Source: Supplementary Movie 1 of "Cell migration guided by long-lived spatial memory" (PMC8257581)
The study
The authors confine single cells to narrow adhesive tracks, follow them by video microscopy for one to several days, and ask what determines how an isolated cell moves when it meets no other cells.

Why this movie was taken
It is part of the basic description of isolated cells on a line. An MDCK epithelial cell (dog kidney line) was seeded on a straight fibronectin track 20 µm wide, micro-contact printed on PDMS; the surface around the track is passivated against adhesion. Cells were treated beforehand with mitomycin C to prevent division. There is one panel, in phase contrast, with no fluorescent marker; the track itself is not labelled in this view. The methods give 6 min between frames for track experiments. A clock is printed at top left, starting at 00:00; the last usable frame reads 07:36, which does not fit the frame count at 6 min, so the clock may restart after 24 h (unsure). Scale bar 100 µm.

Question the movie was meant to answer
How do the shape and position of an isolated cell on a narrow track behave over time?

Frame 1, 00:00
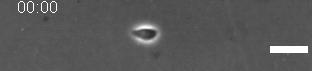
A single MDCK cell, an epithelial cell taken out of its sheet, sits on a fibronectin strip that gives it only two directions to go. Its integrins can bind the strip but not the passivated surface beside it, so spreading and traction are channelled along one axis. In crawling cells generally, Rac-driven actin polymerization pushes a lamellipodium forward, new adhesions grip the matrix, and RhoA-driven myosin contraction pulls in the rear. A cell on a line can build such a front at either end, and the two ends compete. With no neighbours to impose contact inhibition and division blocked by mitomycin C, any persistence, stalling or reversal must come largely from the cell itself and its interaction with the track. The experiment asks which of these it does.

At the start the cell is attached and already asymmetric: its body is a teardrop about 60 µm long, blunt at one end and tapering along the track at the other. The strong phase halo along its flanks suggests a thick body with steep sides, probably because the strip's edges limit sideways spreading. The taper could be a retracting tail or a narrow, thin protrusion. One frame shows shape asymmetry, not direction of travel, so which end leads remains open.

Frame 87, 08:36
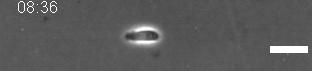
The cell spends these hours spreading in place rather than migrating. Most of the change comes early: by 01:24 the cell has lengthened from under 70 to about 95 µm, with the tapered end advancing some 20 µm and the blunt end less than half as much; most of this happens within the first half hour. The taper was therefore not a retracting tail but an end able to protrude, probably through actin polymerization and new integrin adhesions on the fibronectin. One flank has also straightened, as expected if adhesions now line up along the strip's edge.

Length then peaks near 100 µm around 02:48 and eases to just under 90 µm, with both ends nearly fixed. The blunt end does not follow the advance, so protrusion has not become translocation; probably adhesion and protrusive activity at the two ends roughly balance, with myosin tension pulling between them. From about 06:00 the body turns paler and its halo roughly doubles over the interval, and both stay raised at 08:36. That points to lasting thickening, probably as tension draws material back from the tips, rather than one brief contraction. Neither end has yet won.

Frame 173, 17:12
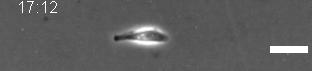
The cell starts to pulse: it repeatedly stretches from both ends and shortens again, instead of choosing a direction. Until about 15:00 the excursions are small. The tapered end moves in and out by 10-25 µm, and the formerly blunt end puts out a small foot by 11:36, another by 12:48, and loses it again by 13:36, when the whole cell is only about 80 µm long. These first feet probably had too little adhesion to last.

From 15:12 the strokes grow. The cell reaches about 142 µm at 15:36, falls back to about 115-120 µm by 16:00-16:12, reaches 147 µm at 16:36, falls to about 113 µm by 17:00 and is again near 137 µm at 17:12, close to one cycle an hour. At 16:36 the body has slipped some 20 µm toward the original end, leaving a dark foot stranded behind it on a faint bridge, so that adhesion held while the cell body pulled away. By 17:12 the original protrusion is a narrow stalk with a dark, knobbed tip, just re-extended. The cell is polarized both ways, and each end grips, yields and regrows, probably as myosin tension tests its adhesions.

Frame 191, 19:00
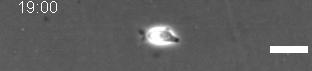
The standoff breaks: after several more pulses the cell lets go of its original protrusion, and the formerly blunt end becomes the front. Both ends are unsteady first. The blunt end reaches out to about 145 µm total length at 17:48, then loses roughly 20-25 µm by 18:00 while the stalk's tip barely moves. The stalk then draws in by 18:24, re-extends by 18:36 and draws in again by 18:48, while the opposite end regrows beyond its earlier reach. The stalk therefore yields and regrows before it fails; it is not simply being reeled in.

Within the next 12 minutes the stalk collapses by about 50 µm and the body jumps some 25-40 µm toward the advancing end. The fast recoil suggests that myosin tension, stored by stretching, overcame the stalk's integrin adhesions. The cell shortens to below 90 µm and its halo flares, as expected if the recoiling material heaps into a thick, rounded rear. Dark specks behind it are probably tail remnants or tip material still tethered by retraction fibres. The leading tip still holds, which argues against wholesale detachment. This is the first large translocation; whether the new polarity lasts is open.

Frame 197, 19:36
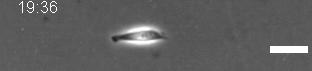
The cell reverses: the end that had just recoiled becomes the front, so the polarity in my last note was short-lived. By 19:12 that rounded end has sent out a broad, flat, dark protrusion, past where the specks lay and more than 70 µm beyond the body's earlier edge. Such speed suggests respreading along membrane or retraction fibres still attached to the fibronectin, with renewed actin protrusion, rather than a front built from nothing. The opposite tip still holds, stretching the cell to roughly 165 µm.

By 19:24 that opposite tip has let go, withdrawing about 45 µm into a blunt, bright rear, while the new front gains only about 10 µm. By 19:36 the body has moved forward into the protrusion, leaving a thin trailing thread and a narrowed front with a dark tip. Stretch followed by rear release again moves the body, now the other way. Probably releasing one end freed membrane, and perhaps Rac activity, for renewed competition.

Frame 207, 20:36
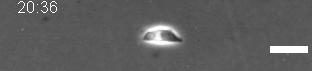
The cell reverses again within an hour: the end it had let go by 19:24 becomes the front. Up to 19:48 the other end still leads, gaining under 10 µm. By 20:00 the trailing end has widened and pushed out about 25 µm, past the thin thread of the last note. That thread was thus probably still bound to the fibronectin, giving renewed actin protrusion a foothold, and its end was not a committed rear.

Stretched to about 160 µm, the cell now shifts before it snaps. By 20:24 the thick body has moved 20 µm or more toward the new front while the opposite end draws in by a similar amount and thins. Between 20:24 and 20:36 that end recoils some 65 µm into a blunt, halo-bright rear, leaving the cell about 100 µm long. The front loses no ground, consistent with myosin tension breaking the weaker adhesions. The recurring stretch, release and reversal without neighbours favours a cell-intrinsic polarity switch.

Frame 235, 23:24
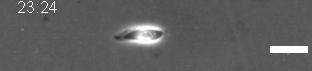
The cell keeps cycling through stretch, release and regrowth, and the front of my last note does not last. The end that had recoiled by 20:36 springs out about 75 µm by 21:00, draws in by 21:24 leaving a dark remnant, and is out again by 21:36. The same end draws back partly at 22:00, re-extends at 22:12, collapses in two steps by 22:48 into a compact, halo-bright cell, and has reached out again by 23:24. It thus extends and withdraws about every 40 minutes, several times from nearly the same outermost point, probably along material still bound to the fibronectin.

The opposite end mostly holds, apart from a partial withdrawal at 22:00 that leaves a remnant and regrows past it, until it draws in about 50 µm by 23:24 and the body follows the new protrusion. The deep shortenings follow stretches to about 180-190 µm, as expected if stretching loads adhesions until one fails. Release may thus reset the protrusive competition mechanically, so "cell-intrinsic polarity switch" need not mean a separate molecular clock. Net displacement remains small, about 40 µm.

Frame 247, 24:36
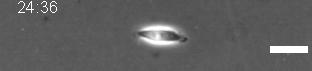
The cell runs through two more stretch-and-shorten cycles, and the front of my last note becomes the rear. By 23:36 the end that had drawn in regrows about 50 µm as a thin, flat foot while the front also gains a little, stretching the cell to about 185 µm, where it stays through 23:48. By 24:00 both ends have pulled back 20-25 µm and the body has thickened. This two-sided shortening suggests whole-cell myosin contraction, or weak grip at both tips, so one end tearing free is not the only way tension is relieved.

Both ends re-extend by 24:12, again to about 185 µm, and only then does one lose: the former front withdraws some 70 µm, roughly 30 by 24:24 and 40 more by 24:36, while the other holds and the body shifts toward it. Shortening twice from a similar length fits tension-limited adhesion, though an internal contractile rhythm remains possible.

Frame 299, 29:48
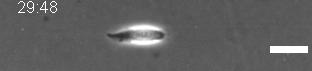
The cell makes many failed attempts before it reverses again, and the end that withdrew by 24:36 finally becomes the front. That end is out again as a thin foot by 24:48, and the cell is about 180 µm long, but by 25:12 it has collapsed to under 100 µm. It then extends and withdraws repeatedly, farthest at 26:24, while the body stays near the holding end for about three hours. At 27:24 and 27:48 the cell is compact and halo-bright; at 27:24 both ends have drawn in, and within 12 minutes each time it is long again. Such fast, two-sided collapse suggests a whole-cell contraction that overcomes grip at both tips; quick regrowth suggests footholds survive.

At 28:00 the cell reaches about 215 µm, and now the other end yields: it draws in some 50 µm by 28:24, regrows by 28:36 and 29:00, and is drawn in to a blunt rear by 29:48. The front creeps outward through these pulses and the body follows by about 40 µm. The reversal is therefore a drift in which end keeps its gains over successive pulses, at about one every 40 minutes, not one smooth crawl. Exceeding the earlier 190 µm argues against a fixed length limit; grip probably varies between attempts.

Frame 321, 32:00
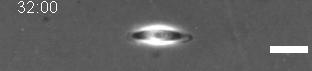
The cell reverses once more: the blunt rear of my last note becomes the front, and the whole cell shifts back along the track. By 30:12 that rear has put out a thin process about 30 µm long while the opposite end gains some 15 µm, stretching the cell to about 200 µm. The thin process mostly draws back by 30:24, so it probably had little grip.

The decisive change falls between 30:48 and 31:12, when the old front withdraws nearly 60 µm, the new front gains about 45 µm and the body follows. Release and advance are not separated in time here, so either could have driven the other. The losing end regrows some 25 µm by 31:36, then loses about 55 µm by 32:00, leaving a faint outline, probably membrane left on the fibronectin. The new front holds, tipped by a thin, looped protrusion. Losing an attempt evidently does not stop an end from protruding again, though its regrowth need not restore its lead.

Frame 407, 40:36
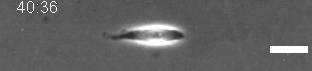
The cell goes on pulsing after 30 hours and more, but its body shifts less and less. The end that lost by 32:00 stretches out some 50 µm by 33:24, bringing the cell to roughly 210 µm; by 34:48 it has withdrawn about 50-65 µm, the looped front has gained about 20 µm and the body has followed. By 36:12 the body has come back nearly 40 µm as the other end regrows. From then on it mostly stays within about 35 µm and ends within 10 µm of where it began.

The ends do not rest in this time. The cell swings between about 150 and 270 µm, one length peak about every 45 minutes. At 37:48 and again at 39:24 both ends have drawn in together, to about 150 µm, from 250 µm or more within the hour before; by the next view both are reaching out again. Symmetric shortening suggests cell-wide contraction, and because both tips yield alike the body has no reason to travel. At 40:36 one end is a narrow, dark stalk with a faint tip, one more extension without a settled polarity. Opposing traction probably holds the body between the ends even while each repeatedly loses and regains its grip.

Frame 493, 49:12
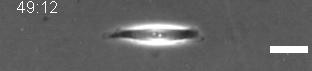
The cell rocks back and forth around one place, with two rhythms. The body, with its bright granules, swings about 30-35 µm: toward one end by 42:36, back by 43:24, out again by 44:48, back by 46:24 and out by 48:00. That is a body cycle of about two and a half to three hours, the most regular stretch so far. The tips move faster: the cell's length peaks about every 45 minutes, between roughly 165 and 275 µm. Several short extensions and withdrawals thus fit into each body swing, and the body probably follows whichever end keeps its gains over several strokes.

The losing ends often leave thin, dark remnants, and later protrusions reach past them, again suggesting a retained foothold on the fibronectin. The cell no longer rounds up into the compact, bright form; both ends keep some grip, probably because a longer cell has more adhesion.

From 44:00 to 44:36 a process from another cell enters the track and leaves, never nearer than about 220 µm. The rocking was under way before and continues after, so neither collision nor this visit is needed for reversal, although soluble signals cannot be excluded.

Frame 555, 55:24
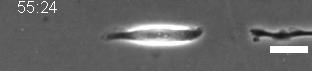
The cell keeps alternating its ends, now with smaller body shifts, and a neighbour comes in along the track. By 50:12 one end has drawn in about 60 µm while the opposite end stays nearly fixed, and the granules move some 20 µm toward the holding end. The withdrawn end regrows about 30 µm by 51:12 and, with short pauses and setbacks, continues outward to about 53:00 as the opposite end draws in, bringing the body back roughly 20 µm. From 54:24 to 55:24 both ends extend to about 255 µm or more with little net body movement, so adhesion and traction at the two ends probably balance again. Single strokes still change length by up to 50 µm in 12 minutes, but the body answers them less.

The neighbour's process enters by 53:48 with a forked front, like a protrusion gripping both edges of the strip, and extends on a long, dark stalk, advancing about 95 µm between 54:24 and 55:24. A gap of roughly 125 µm remains, and the reversals began long before, so contact cannot explain them; soluble cues are not excluded.

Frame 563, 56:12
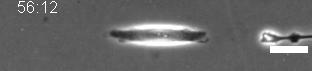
The neighbour extends and then lets go without visibly touching our cell, so the cell is still free of visible contact. The neighbour's process advances about 40 µm by 55:48, narrowing the gap to roughly 75 µm. It then falls back a little and withdraws about 60 µm between 56:00 and 56:12, ending as a halo-bright, looped tip on a thin, beaded stalk. Such fast recoil suggests that its adhesions failed under myosin tension, as at our cell's own releases. Loss of an extension therefore does not seem to need collision, although soluble cues remain possible.

Our cell stays in its two-ended standoff. The end facing the neighbour gains some 10-15 µm and holds, while the far end draws in, re-extends by about 20 µm at 56:00 and draws in again. The granules in the body barely move and length remains near 250 µm, so these brief tip excursions do not shift the balance of traction enough to move the body.

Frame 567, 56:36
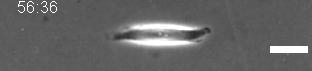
The neighbour withdraws completely from view without visible contact, while our cell keeps its two-ended standoff. At 56:24 the neighbour's looped tip and beaded stalk have become a thicker taper, its tip only about 10 µm further back, so the tip probably still gripped the fibronectin as material filled the stalk. By 56:36 at least 125 µm of it has gone, most simply a recoil after its adhesions failed, though detachment of the whole cell is possible.

Our cell draws in its far end by some 15 µm, then extends a faint process there; the facing end sends out a narrow, knobbed tip about 10 µm further. Length dips to roughly 240 µm and recovers, and the granules stay put. Both ends thus remain protrusive, but probably with too little change in grip or traction to tip the balance and move the body.

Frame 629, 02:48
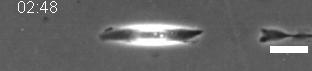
The cell remains in its two-ended standoff for about six more hours (the clock rolls over at 60 h, so 02:48 means roughly 62:48). Its tips still pulse, but the strokes are now small for its length. The facing end draws in about 25 µm by 57:12 and is back by 57:36. The far end gains some 30 µm by 57:36, is drawn in by about as much at 59:12-59:24 and at 00:24, advances again by 01:36, draws in once more at 02:24 and is out at 02:48. Length stays between about 235 and 280 µm without a large recoil, and the body ends only 10-20 µm from where it began, so adhesion at both ends probably holds against myosin tension.

The other cell does the swinging. Its process re-enters by 58:00, advances to within about 150 µm by 59:00, recoils to a rounded, halo-bright tip at 59:24, still trails a hammer-shaped tip at 59:36 and is gone by 00:00. It returns from about 02:00 and at 02:48 is a forked foot on a thin stalk. If this is the same neighbour, it did not detach at 56:36 and is itself cycling through extension and withdrawal; visible contact is not the trigger, because the gap never closes.

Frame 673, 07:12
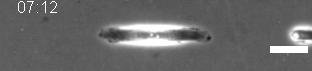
The cell shortens symmetrically and then re-extends at both ends, without breaking its standoff. By 03:36 both ends have drawn in, taking length from about 270 to roughly 225-250 µm and leaving a faint process at the facing end, probably still bound to fibronectin. Length recovers by 04:24 and creeps to about 290 µm by 07:12, while the granules wander 10-15 µm without a lasting shift. Near-equal withdrawal suggests cell-wide contraction that the adhesions survived. Both ends are often forked, with small processes along the flanks, suggesting that grip concentrates at the strip's edges.

The neighbour keeps swinging: it advances about 35 µm on a thin stalk by 03:24, to a gap of about 110 µm, and its tip foot is almost cut off from the body by a thin neck. It falls back, advances a second time by 04:24, then recoils through a rounded, halo-bright tip at 04:48 and is gone at 05:00. It re-enters by 05:24 and spreads into a two-pronged front by 06:48. Between 07:00 and 07:12 that front is drawn back some 55-60 µm into a blunt, halo-bright end, resembling our cell's earlier released rears. The gap never closes, so visible contact again cannot be the trigger.

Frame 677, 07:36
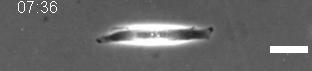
The cell ends the movie, after roughly 67 hours, still in its two-ended standoff, with both ends active and the body held still. Length dips by only a few µm at 07:24, then reaches about 305-310 µm, the longest yet, as both ends gain some 10 µm by 07:36. The granules do not shift, so traction at the two ends probably still balances. Each tip changes flank within these 24 minutes: the far end's small loop on one side gives way to a foot along the other, and the facing end does the reverse. Small protrusions therefore probably turn over quickly along the strip's edges while adhesions behind them keep their grip.

The neighbour's blunt end withdraws about 50 µm by 07:24, leaving only a dark tip in view, and is gone by 07:36. That supports reading it as a rear. The gap was already about 200 µm, so visible contact did not trigger it.

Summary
A single MDCK cell on a fibronectin line can build a protrusive front at either end. Its two fronts compete, probably through actin-driven protrusion, integrin grip and myosin tension, none of which is labelled. It spread from about 60 to 100 µm in the first hours, and from about 15:00 it pulsed, stretching and shortening about once an hour. Between 18:48 and 19:00 one end recoiled and the body jumped; within minutes that end regrew and led. From then to about 50 h a length peak came roughly every 40-50 minutes, and the body crossed back and forth less often. Abrupt collapses continued well past 24 h (25:12, 27:24, 27:48), some with both ends yielding together (37:48, 39:24). From about 42:00 to 48:00 the body swung about 30-35 µm with a cycle of two and a half to three hours. From about 54:24 the cell settled into a two-ended standoff, both tips active and the body nearly still, and reached 305-310 µm at the final 07:36 (about 67.6 h if the clock rolls over at 60 h). A neighbour came briefly at 44:00 and repeatedly from 53:48, always without visible contact.

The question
The cell repeatedly elongates, shortens and swaps its leading end, while its body moves to and fro within about 95 µm of track and ends only about 20 µm from its start. Recoils and reversals are clear at 18:48-19:36, 20:24-20:36, 22:48-23:24 and 27:24-28:36. The tips pulse faster than the body swings, and the body swings fade as the cell grows longer. Reversal needs no visible contact. Cells differ, however. The paper's other phase-contrast cell on the same kind of track starts with excursions of about 100 µm and widens them to over 350 µm by 50-60 h. The paper's comparison movie shows that other cell as the control it says is in Movie 1, so the cell here may be the intended static example. Highly elongated cells that switch polarity with little net movement are also known for endothelial cells on lines [PMC9626447]. One unlabelled cell cannot give the mechanism or the frequency of each behaviour.

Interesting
First, the cell's ends often regrow past dark remnants left by withdrawal (22:12, 43:36), and its reach widens only slowly. One end first reached its outer limit by 30:48 and then turned back at nearly that place for 37 hours; the other crept out about 45 µm from 27 h to the end. The cell may condition the fibronectin or leave matrix and membrane that favour re-extension, confining it to familiar track. The regrowth and the limit are clear; memory is a guess from this movie. The paper's comparison movie supports it: on a conditioned track a cell ran more than a millimetre in one direction, while the control oscillated over a short stretch. Label matrix and membrane deposits, and erase the used track ahead of one end.

Second, the cell lengthens about fivefold while late body swings fade. Its halo strengthens as it lengthens, so it probably did not simply flatten. Arrested cells of other types go on gaining mass [PMC10659931], so division-blocked growth is plausible, and stronger adhesion is another possibility. I am confident of the lengthening, not its cause. Measure cell volume and traction, and compare cells without mitomycin C.

Third, both ends can shorten together (24:00, 37:48, 03:36), and the neighbour also loses long extensions without contact. This could reflect contractile pulses as well as local adhesion failure. In the paper's PBD-YFP cell, the signal for active Rac/Cdc42 is stronger at the leading end while the cell oscillates and nearly even when it is long and still. A lost front-rear Rac/Cdc42 difference could therefore underlie this cell's late standoff, but that is untested here. Image Rac, myosin and paxillin together in such a cell, and locally inhibit contractility.

